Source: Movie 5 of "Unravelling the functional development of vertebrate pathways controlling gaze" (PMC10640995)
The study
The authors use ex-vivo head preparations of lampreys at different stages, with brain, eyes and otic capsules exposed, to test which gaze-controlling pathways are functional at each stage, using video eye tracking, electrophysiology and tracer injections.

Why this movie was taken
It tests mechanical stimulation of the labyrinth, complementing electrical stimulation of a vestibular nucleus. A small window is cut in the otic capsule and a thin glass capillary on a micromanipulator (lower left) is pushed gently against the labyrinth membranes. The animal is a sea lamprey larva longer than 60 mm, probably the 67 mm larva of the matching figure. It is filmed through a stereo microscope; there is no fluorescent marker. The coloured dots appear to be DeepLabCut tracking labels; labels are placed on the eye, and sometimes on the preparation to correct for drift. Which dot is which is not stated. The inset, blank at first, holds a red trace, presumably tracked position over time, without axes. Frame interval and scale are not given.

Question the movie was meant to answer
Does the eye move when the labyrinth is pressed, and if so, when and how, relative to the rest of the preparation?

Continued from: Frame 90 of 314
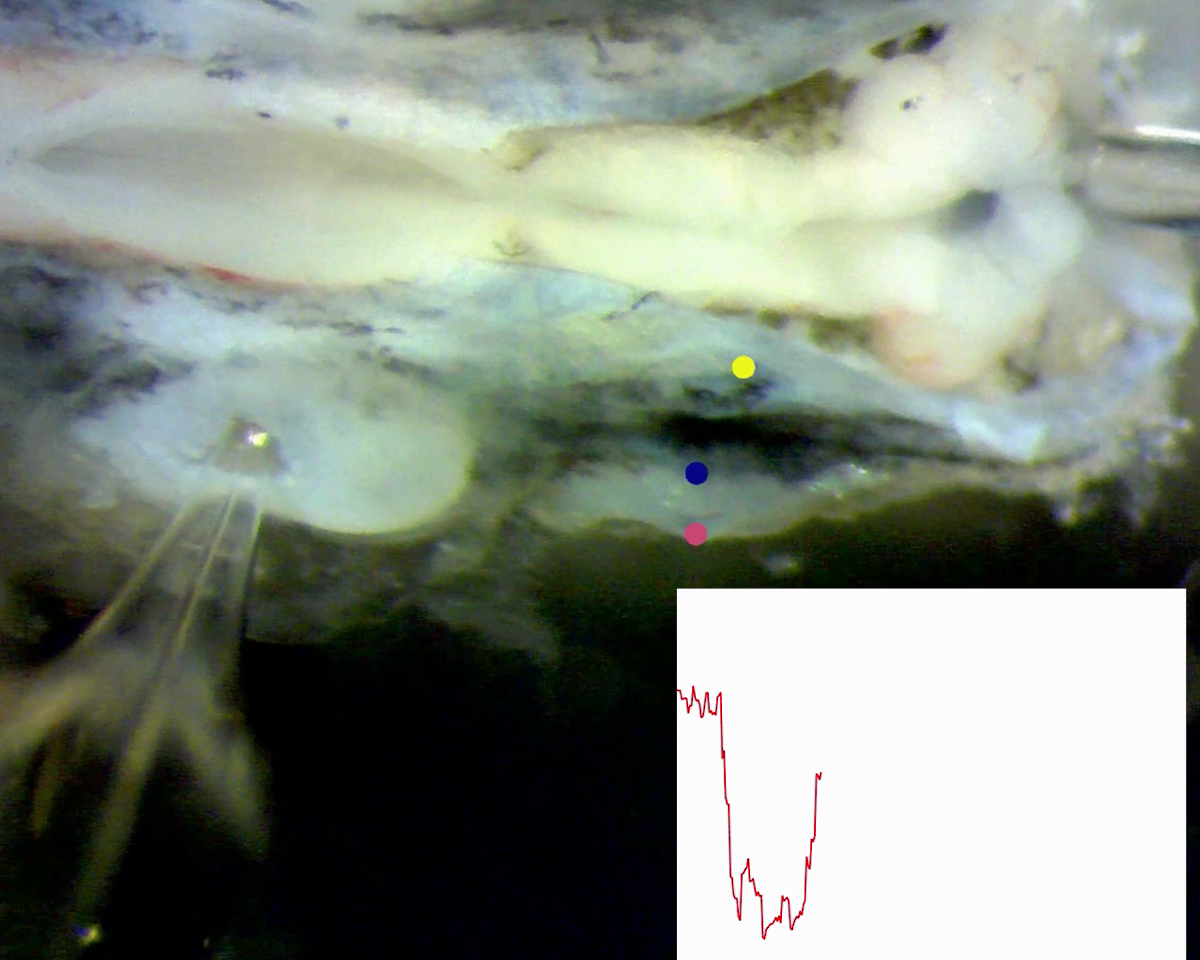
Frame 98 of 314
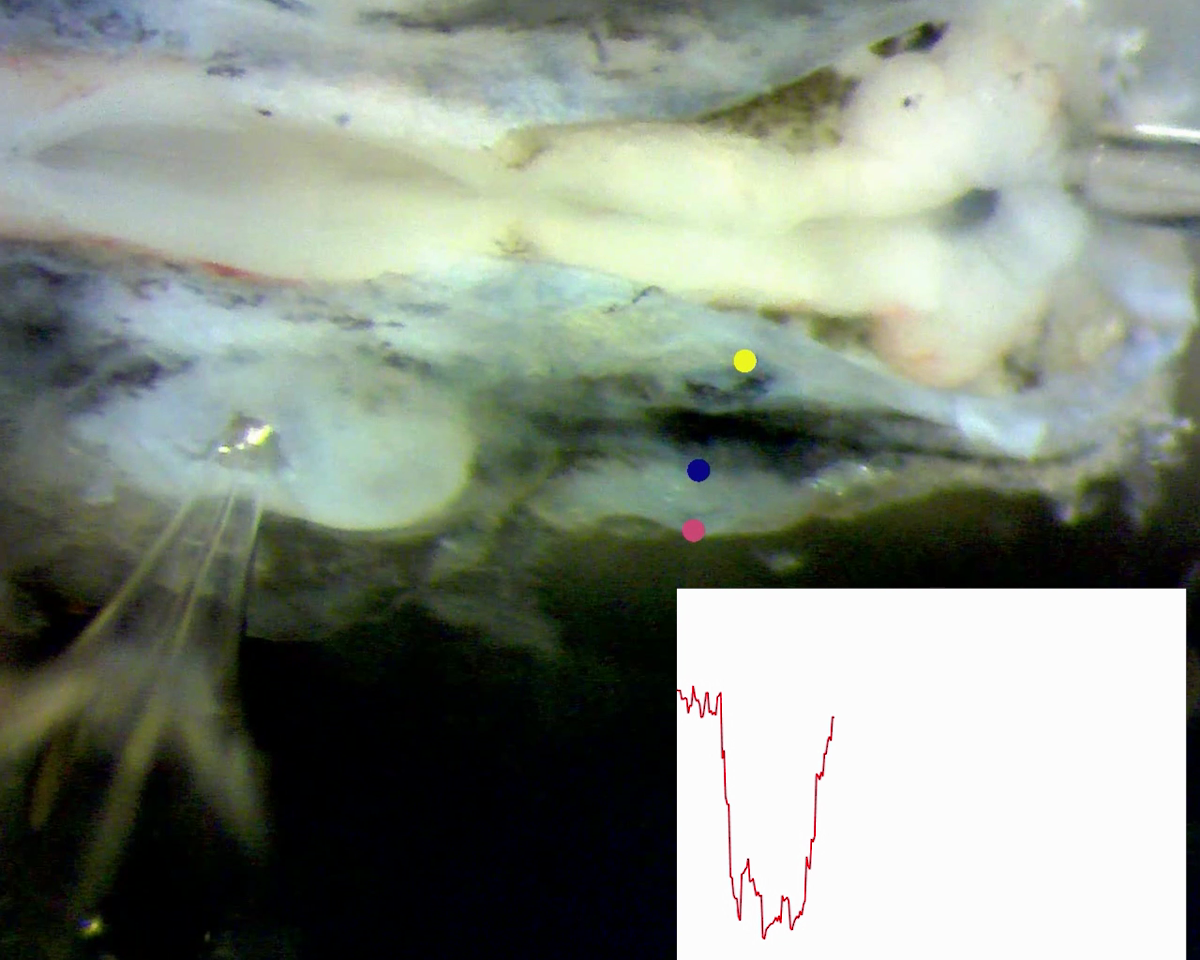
The eye is back in about its resting relation to the nearby tissue, so the held displacement is nearly over as the pressure comes off. After its pause, the trace climbs in smaller steps and reaches the lower edge of its baseline wavering. The gap reopens a little more because the tissue nearer the brain still moves inward faster than the eye. The brain and capsule also shift inward, accounting for most of the eye's movement.

The capillary shaft keeps moving inward, by more than twice as much as the capsule, and the reflection in the window flares well beyond its starting size and then breaks up. The membrane or fluid surface is therefore probably springing into a new shape as the capillary lets go, although its tip does not visibly leave the window.

Extraocular muscles relaxing as vestibular drive falls could add to this gradual end, but elastic recoil of the tissue beside the eye explains it at least as well. The eye shows no rotation that stands out from tracking error.

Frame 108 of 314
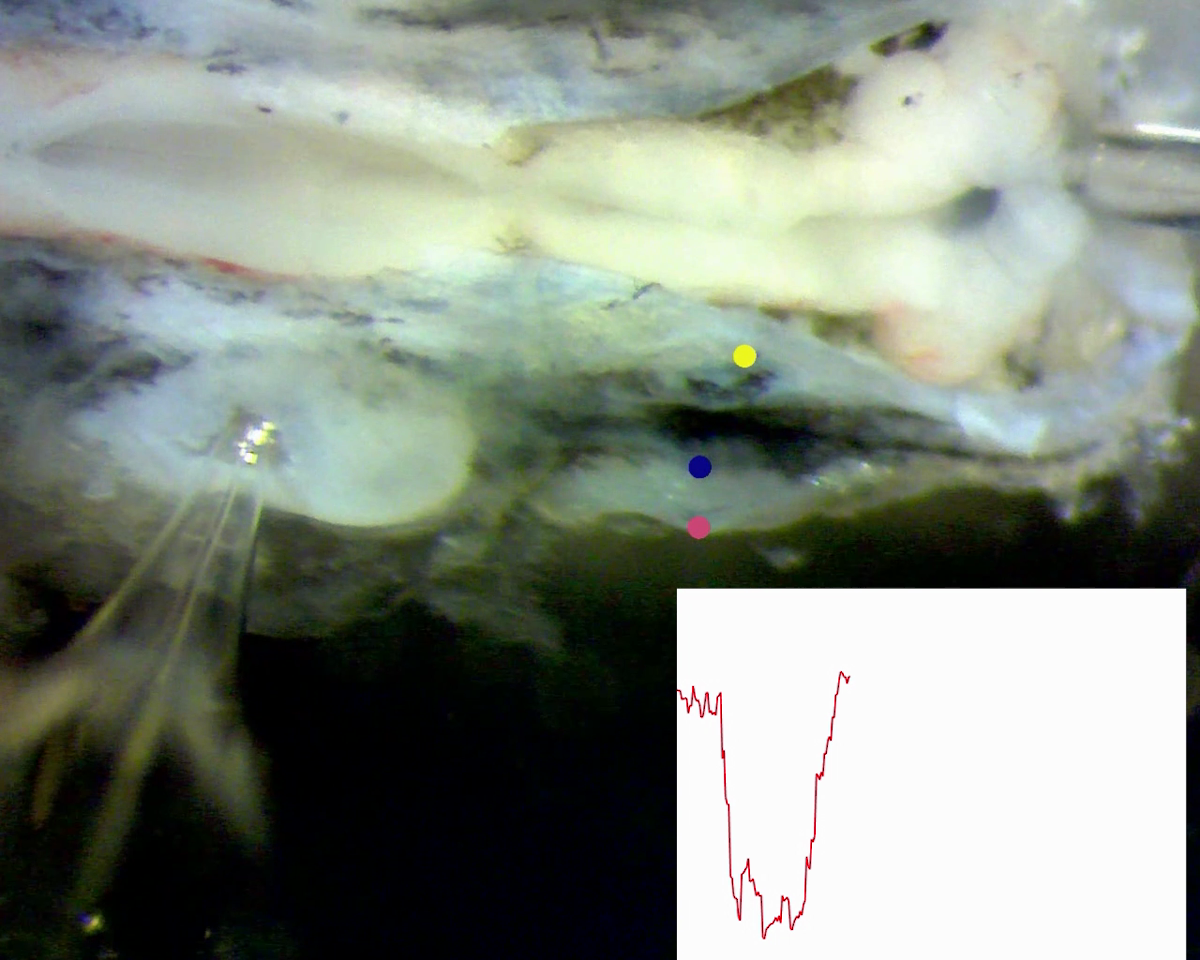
The eye completes its return to its resting relation and slightly overshoots, so the held displacement has ended. The trace climbs just past its baseline wavering, then levels off with a small dip. The gap between the eye and the tissue nearer the brain barely changes as both swing inward with the brain and capsule. The label at the eye's outer edge jumps forward along the margin, but the specks on the eye and the neighbouring tissue move forward only slightly and together. That jump is therefore probably the label sliding along a smooth edge, and not an eye rotation.

The membrane or fluid surface at the window changes early and settles as the trace levels off, and the capillary shaft now moves inward in step with the capsule, as expected once the pressure has eased. Afferent firing could briefly fall below its resting rate after release and let the eye overshoot, but residual displacement of the swinging tissue could do the same and fits the shared movement better.

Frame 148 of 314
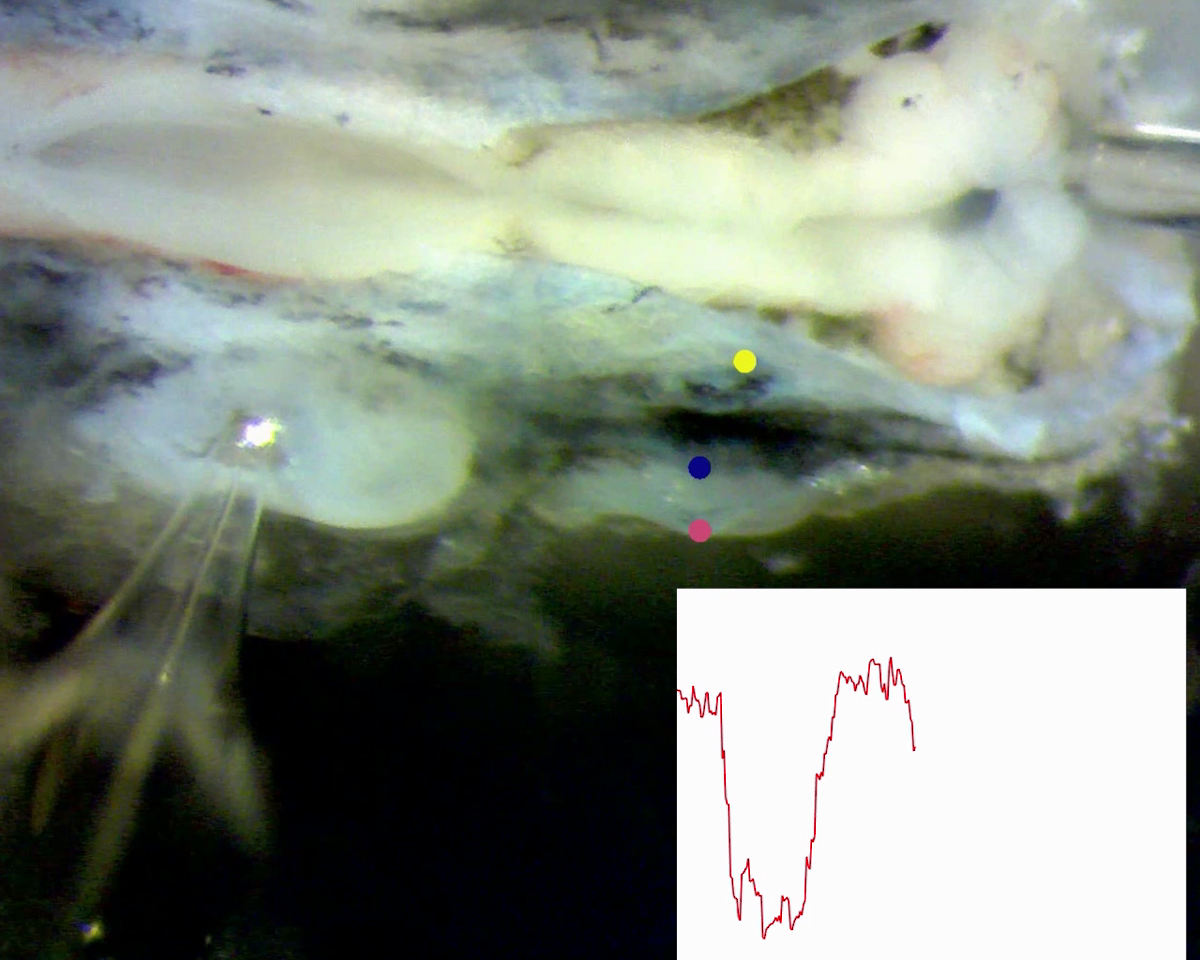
The eye rests after the first displacement, then the head begins a second outward swing that carries the eye with it. For most of the interval the trace wavers slightly above the original baseline, which suggests a small shift in resting position rather than a brief afferent rebound. At the end the trace falls steeply by roughly a third of the first drop.

The eye surface, brain and capsule all move outward by similar amounts from about frame 125, and the tissue nearer the brain moves somewhat more, so the gap narrows gradually. No landmark on the eye makes a sudden move to match the final drop of the trace, which is therefore partly label jitter.

The capillary shaft moves outward relative to the capsule from about frame 140, so the capillary is probably being advanced again. The bright surface at the window only broadens further, without the shrinking that accompanied the first push, so hair cells may not yet be strongly deflected. There is no independent eye movement here to attribute to a reflex.

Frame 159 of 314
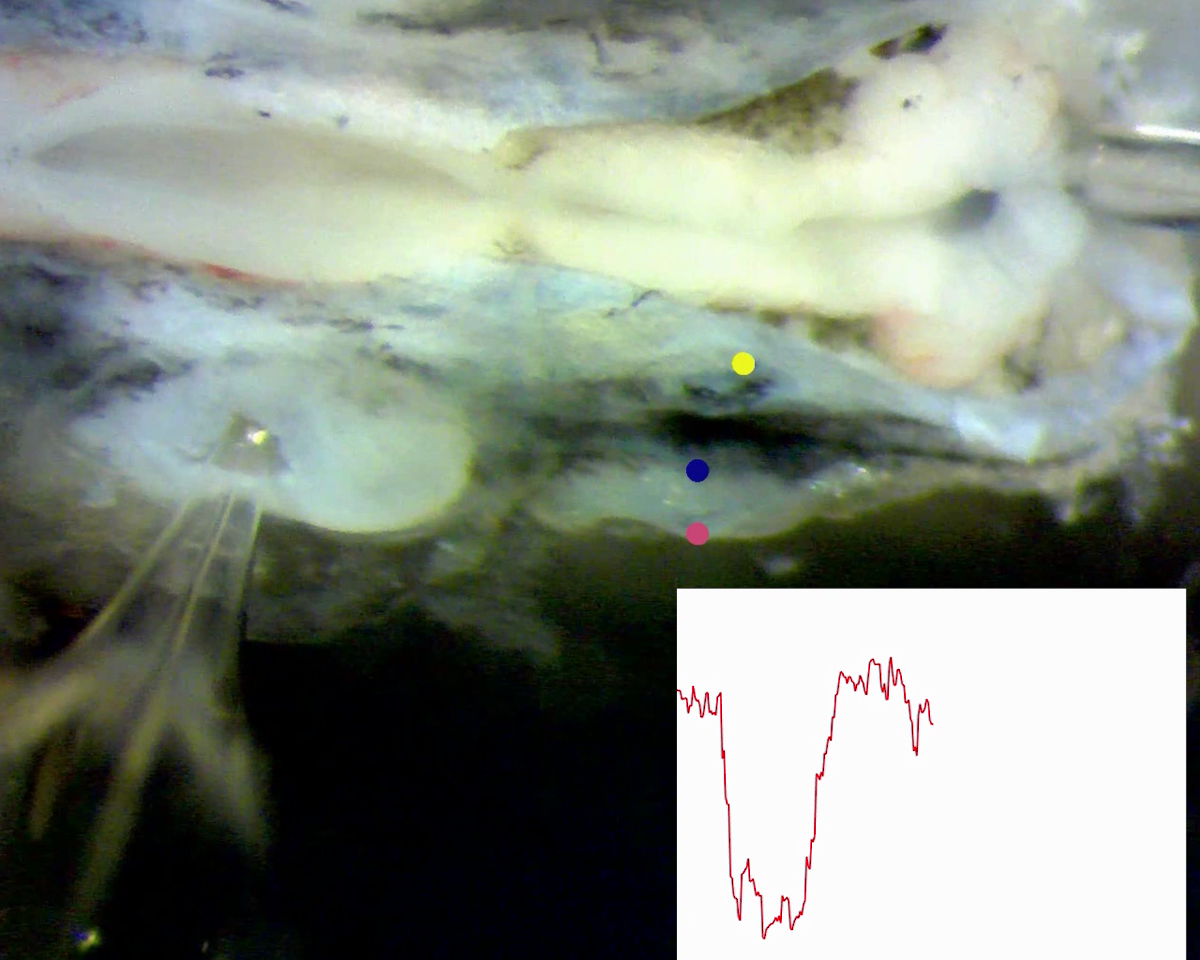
The eye settles near its original resting relation to the nearby tissue, so the vestibulo-ocular pathway shows no sustained motor output here, even though the labyrinth is probably being loaded again. The trace reaches its trough just after the interval begins, rebounds quickly to about the original baseline, then wavers and edges lower. The eye, the tissue nearer the brain, the capsule and the brain all move outward and slightly back together, with little change in spacing.

The capillary shaft moves outward more than the capsule, and the broad reflection at the window shrinks abruptly near frame 150 to about its size at the start of the movie. Shrinking of this reflection accompanied the first push and its return accompanied release, so this change points to rising contact, not to pressure easing.

If so, a light contact deflects hair cells too weakly, or too slowly, to hold the extraocular muscles contracted. The brief dip in the trace has no clear counterpart in the eye itself and is best read as jitter or a small tug.

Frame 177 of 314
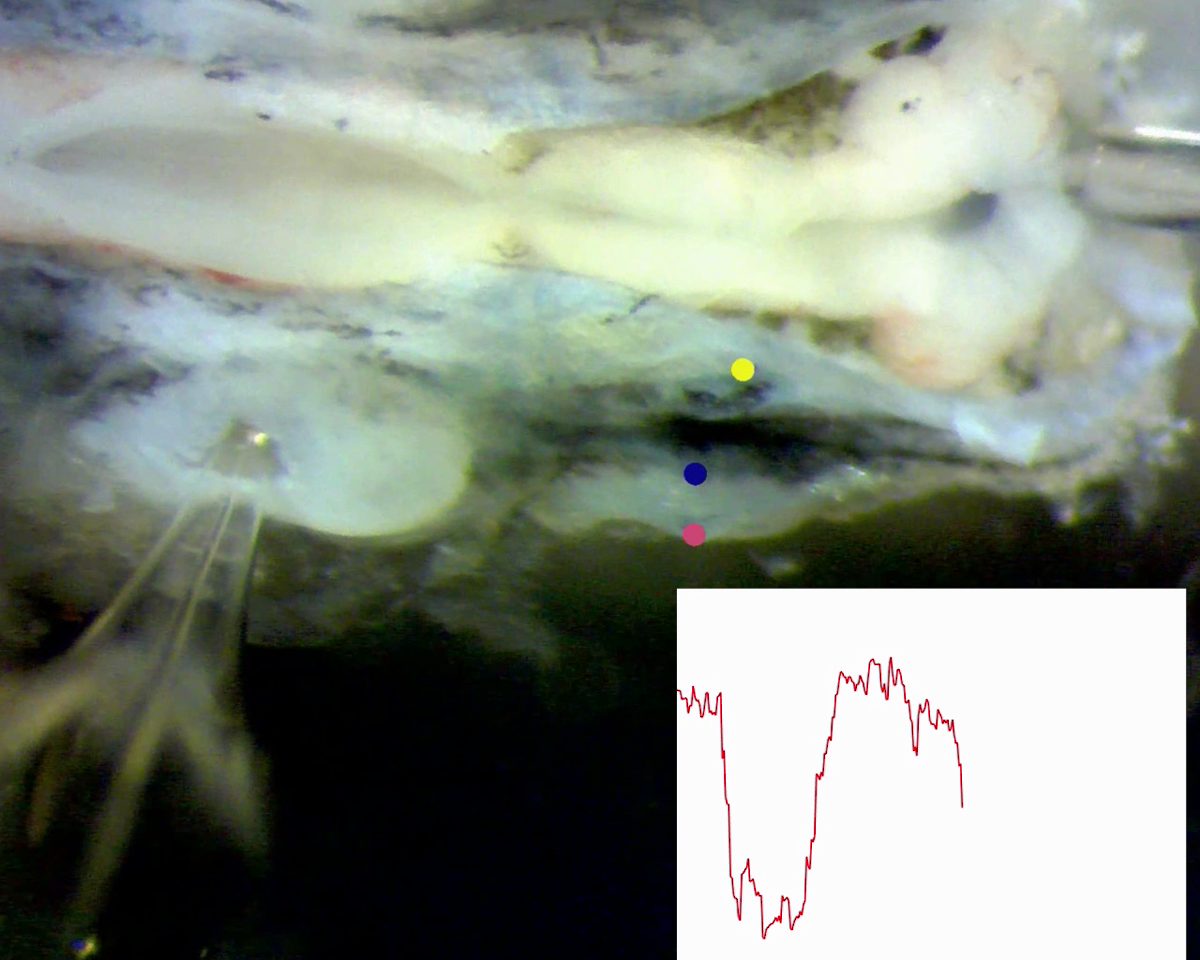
The labyrinth is probably being pressed again, and the eye's relation to nearby tissue changes for a second time. For most of the interval the trace wavers slightly below the original baseline while the eye, nearby tissue, capsule and brain swing outward together. From about frame 171 the trace plunges by about a third of the first drop and is still falling.

The capillary shaft shifts farther outward beyond the capsule, and the window reflection shrinks below its starting size, as it did at the first onset. The capsule and the tissue nearer the brain then move outward more than the eye surface, which keeps closer to the brain. The narrowing is again mostly the tissue's doing. The eye, the tissue and the capsule all shift slightly back together, so this backward step is no sign of a particular muscle.

Hair cells could be deflected again and drive a compensating pull that holds the eye, and the outer margin does lag the outward swing. A passive lag of a loosely attached eye would look the same.

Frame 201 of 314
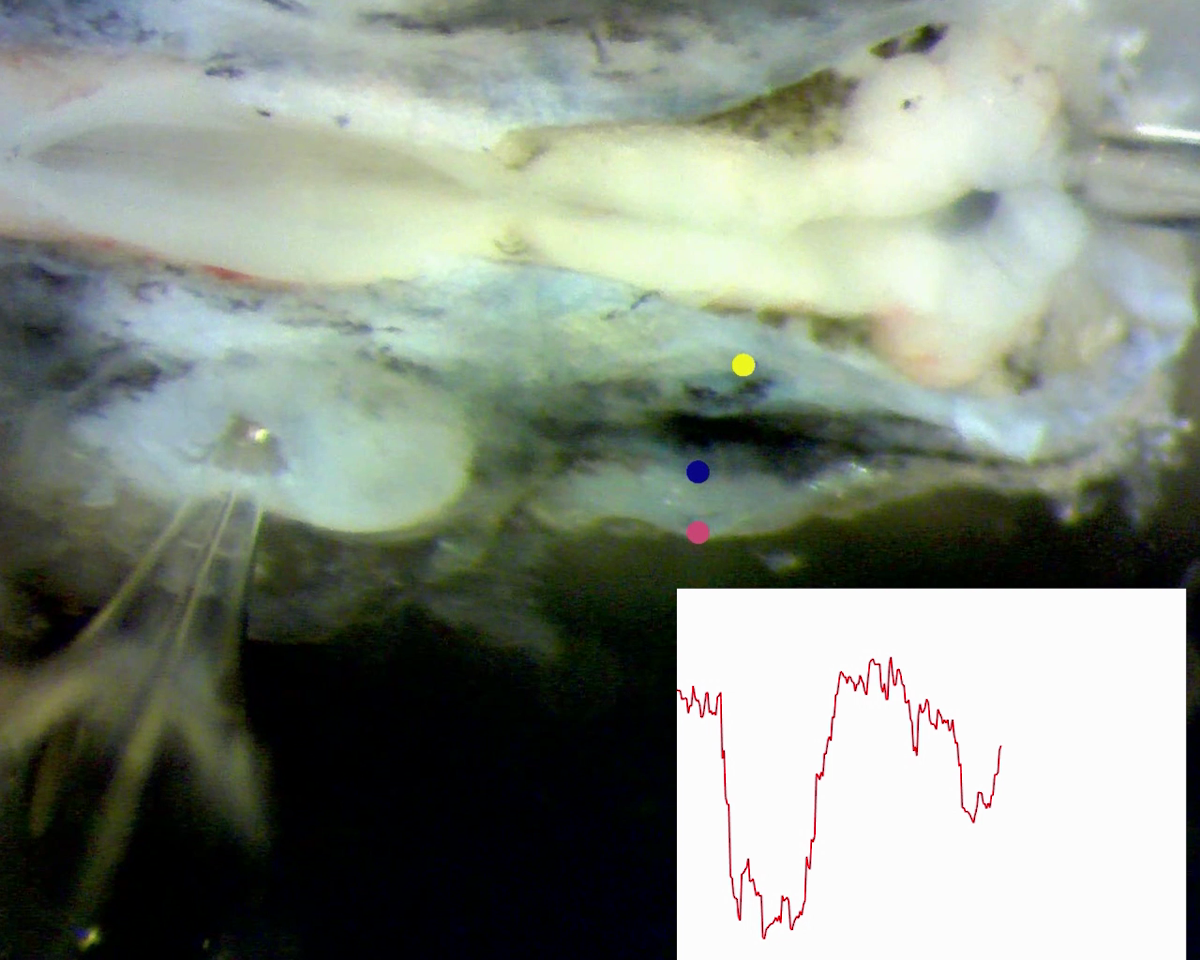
The second displacement stays small and brief, and the eye's relation to the tissue is already recovering, so any vestibular drive was weaker or shorter than the first time. The trace falls only slightly further, bottoms out near frame 184 at about half the depth of the first trough, hesitates, then climbs to recover well over half of its drop, still below baseline. Landmarks on the eye and the tissue show the same half-sized change, so the smaller amplitude is real.

On the way back, the eye, the tissue nearer the brain and the capsule all move inward by similar amounts and shift slightly forward together. This reverses the shared backward step at onset and fits the side of the head returning, with no distinct extraocular muscle action.

The capillary shaft moves inward clearly more than the capsule from about frame 194, so pressure is probably starting to ease, although the window stays dark with a small reflection. Hair-cell deflection may have been slight or adapted quickly, but a lighter push that sprang back would also produce this small, reversible movement.

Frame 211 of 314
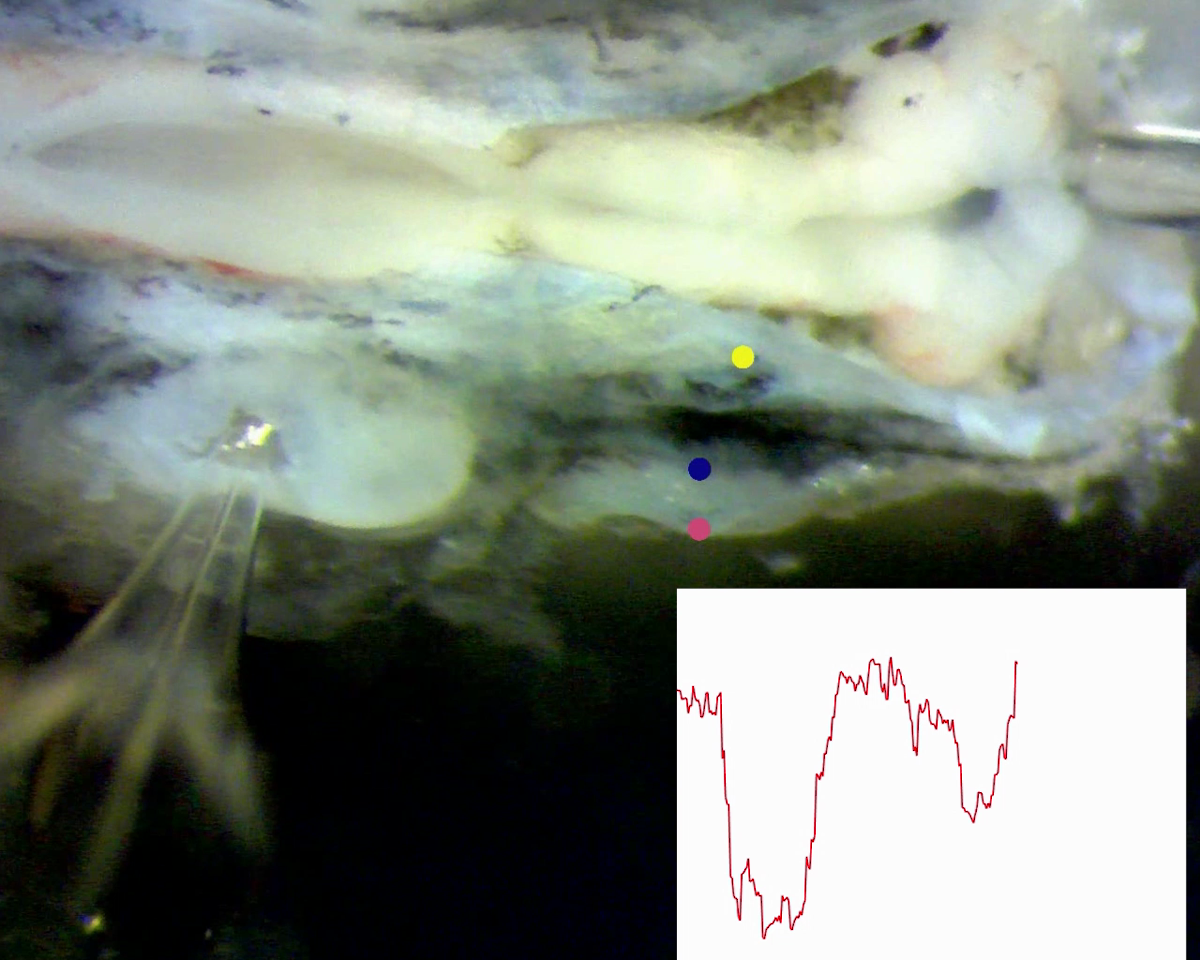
The eye regains and slightly overshoots its original resting relation as the pressure on the labyrinth probably comes off, so any vestibular drive holding the extraocular muscles has ended. The trace pauses with a small dip, then climbs and finally jumps to about the level of the first overshoot. The tissue nearer the brain accounts for most of this: it moves inward about twice as far as the eye surface, which stays close to the brain, while the capsule moves by an intermediate amount.

The capillary shaft moves inward more than three times as far as the capsule, and reflections at the window brighten and spread before the final jump, as they did late in the first return. The membrane or fluid surface therefore probably changes shape as the capillary lets go, though its tip does not visibly leave the window. A repeated overshoot suggests a consistent recoil of the tissue more than a burst of motor output.

